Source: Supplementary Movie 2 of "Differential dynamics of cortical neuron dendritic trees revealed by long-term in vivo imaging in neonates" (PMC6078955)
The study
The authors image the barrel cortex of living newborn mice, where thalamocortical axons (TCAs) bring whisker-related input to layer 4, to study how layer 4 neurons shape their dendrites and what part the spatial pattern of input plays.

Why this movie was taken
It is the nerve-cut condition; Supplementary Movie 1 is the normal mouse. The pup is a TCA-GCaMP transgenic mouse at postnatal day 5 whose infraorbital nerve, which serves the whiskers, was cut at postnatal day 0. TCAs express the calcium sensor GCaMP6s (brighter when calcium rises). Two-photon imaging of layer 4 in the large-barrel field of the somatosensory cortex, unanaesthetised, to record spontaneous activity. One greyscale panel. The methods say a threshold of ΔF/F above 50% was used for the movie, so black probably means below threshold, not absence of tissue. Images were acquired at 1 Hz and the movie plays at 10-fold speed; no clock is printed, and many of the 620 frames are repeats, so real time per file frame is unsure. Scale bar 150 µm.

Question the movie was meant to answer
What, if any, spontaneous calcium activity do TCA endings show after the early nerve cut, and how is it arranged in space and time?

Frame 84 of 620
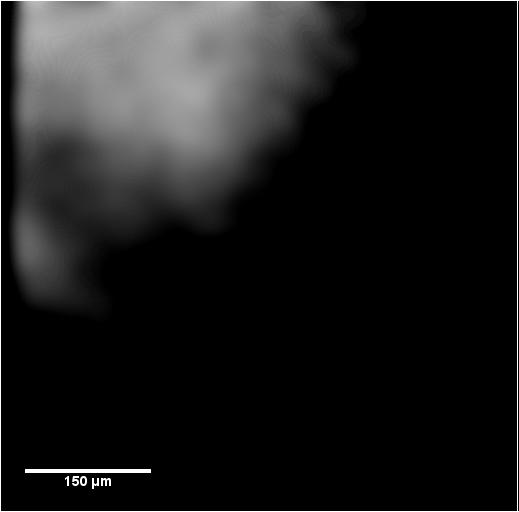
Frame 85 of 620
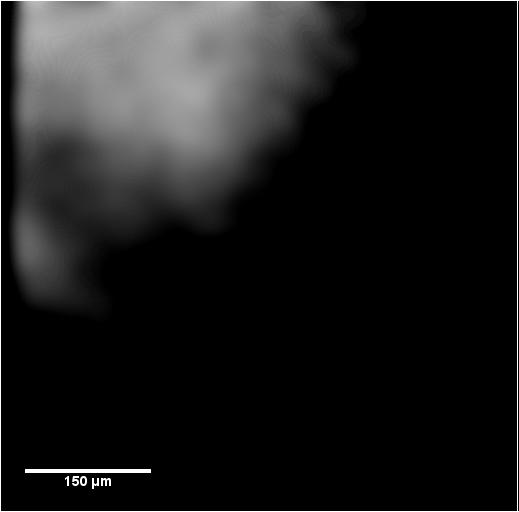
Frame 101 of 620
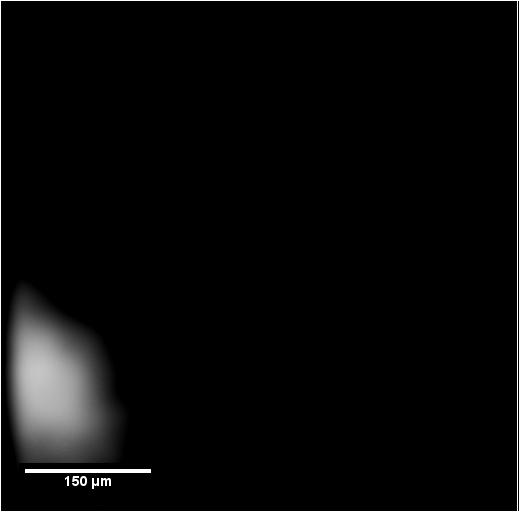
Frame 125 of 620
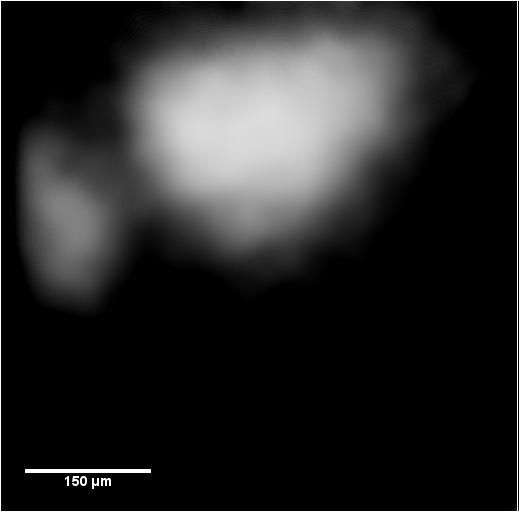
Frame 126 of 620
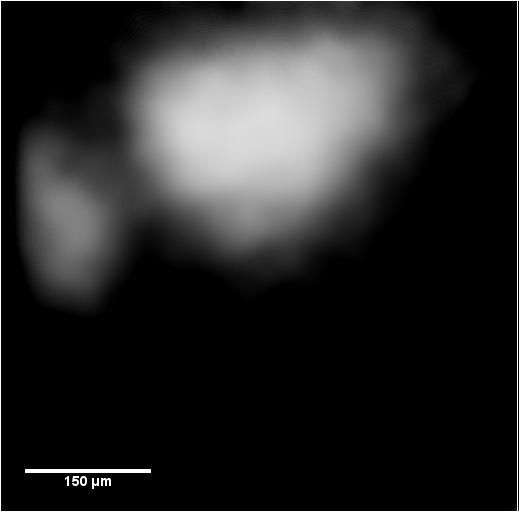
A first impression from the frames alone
A large burst recurs with nearly the same footprint long afterwards. At 75 and again at 195 the active endings form the same unusual outline: most intense low on the side margin, a lobe extending up the inner side, a dark pocket or notch at the upper margin, and an inner border in nearly the same place. Many different bursts occur between them. Changing partners alone would not predict such a match. Inference: some thalamic or brainstem ensembles may be stable and re-used whole, so layer 4 could receive a limited repertoire of large patterns rather than arbitrary combinations.

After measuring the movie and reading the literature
One activity border may persist after nerve cut
In one newborn mouse whose whisker nerve was cut, large bursts of incoming activity vary widely, but at one edge of the view many of them stop near the same line, so two neighbouring input zones there may have stayed partly separate.

What failed comes first. The idea that a whole burst pattern is stored and re-used did not pass its test, and the narrower claim kept here, one surviving border, rests on one pup and loses significance under some settings.

Normal newborn mice have barrels, and spontaneous thalamocortical bursts stop at their edges. The paper reports that cutting the whisker nerve at birth gives large bursts with variable outlines. The first reader saw that two bursts, frames 75 and 195, share a notched shape.

The likeness is real: overlap 0.80, correlation 0.92. It ranks 4th of 80 pairs matched for size and place. When events are shifted at random by up to about 58 um, nearest-neighbour similarity hardly falls (0.816 to 0.797, p=0.06), whereas in the normal mouse it falls clearly (0.882 to 0.744). The inner extent of notched bursts also varies. So whole-pattern reuse is not shown.

The notch itself recurs more than that. Beside the side margin, 26 of 35 event groups that reach either of two zones have an edge within about 29 um of one line. Across it, correlation at 200 um is the lowest in the field. The lowest local correlation in the map lies there, below all 200 shifted controls, and at nearly the same place in each half of the movie.

Several results weaken this. The test is borderline at threshold 100 (p=0.053), fails when the strip within about 115 um of the margin is dropped (p=0.34), and fails when the largest events are removed (p=0.17). Edges from the two sides differ by about 40 um, and none of 9 frames with both zones active has its edge at the line. The zones are not exclusive: they fire together more than time-shifted controls predict. A vessel shadow is unlikely, since pixels on the line light up in 35 frames.

The paper shows one notched burst (Fig 6f) and calls borders variable. Its ROI grid leaves the lower corner unsampled, and its pooled map at a 100% threshold shows no clean line, in keeping with my weaker result at high threshold. Supplementary Fig 6d,e has line-like bands in two other nerve-cut pups, which I could not measure.

My reading, at about 0.55: a local discontinuity in the thalamocortical map survives in this pup, and varied bursts are limited by it. Seen are the edge counts and low correlation; cause and anatomy are untested. Chance overlap of large, margin-clipped bursts remains the main rival. The nearest paper I opened, a review, describes fixed borders in normal pups only in the passages read.

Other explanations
1. Stable ensemble re-used whole (first reader): about 0.12. For: 75/195 r=0.92. Against: clustering p=0.06, inner border ranges over bins 28-44 in notched frames apart from 197, where the row profile fell to half at bin 10.
2. Chance overlap of large smooth events clipped by the margin: about 0.23. For: 75's best match within the null; border test fails at threshold 100, inside 115 um and without large events. Boundary concentration significant only at threshold 25 (p=0.007; 60 and 100: p=0.53, 0.65). Against: map-wide minimum beats 200 controls.
3. Imaging cause (vessel shadow, F0 normalisation, curved plane): about 0.10. For: margin location, only thresholded dF/F supplied. Against: pixels on the line active in 35 frames, smooth profiles cross it in 401 and 515.
Needed tests that cannot be run here: raw fluorescence, histology registration, other nerve-cut pups.

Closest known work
PMC6078955 (source, opened): same data, one notched event shown, concludes variable borders and no clusters. Nearest other paper opened: PMC11140076 (review by Nakagawa and Iwasato, passages): barrel-matched patchwork activity in normal pups, not blocked by cutting the nerve, likely arising in trigeminal ganglion; same kind of fixed border, but no residual border after a P0 cut in the passages read. PMC12364939 (passages): patchwork at P4/5 in normal mice only. PMC5296753: abstract only, thalamic waves and area size. Left as new: a possible single residual border in one P0-cut pup. Mizuno 2018 and Nakazawa 2020 (cited in the review) did not appear in my searches and were not read.

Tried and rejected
First jitter test of boundary concentration was inflated by the image margin and scale-bar box; after cropping only threshold 25 held. Hand-picked edge positions replaced by a census of all 57 frames. Mutual exclusion of zones rejected: coactive 9 frames vs 3.6 expected from time shifts (95% range 1-8); no lagged propagation at 1-4 frames. Dead-tissue or shadow pocket rejected by crease activity in 35 frames. Horizontal-correlation minimum not significant (p=0.18 and 0.115). The split-half map correlation (0.80) only just exceeded its null upper limit (0.79 at small jitter). Only odd file frames were decoded; I assume frames are repeated in pairs.

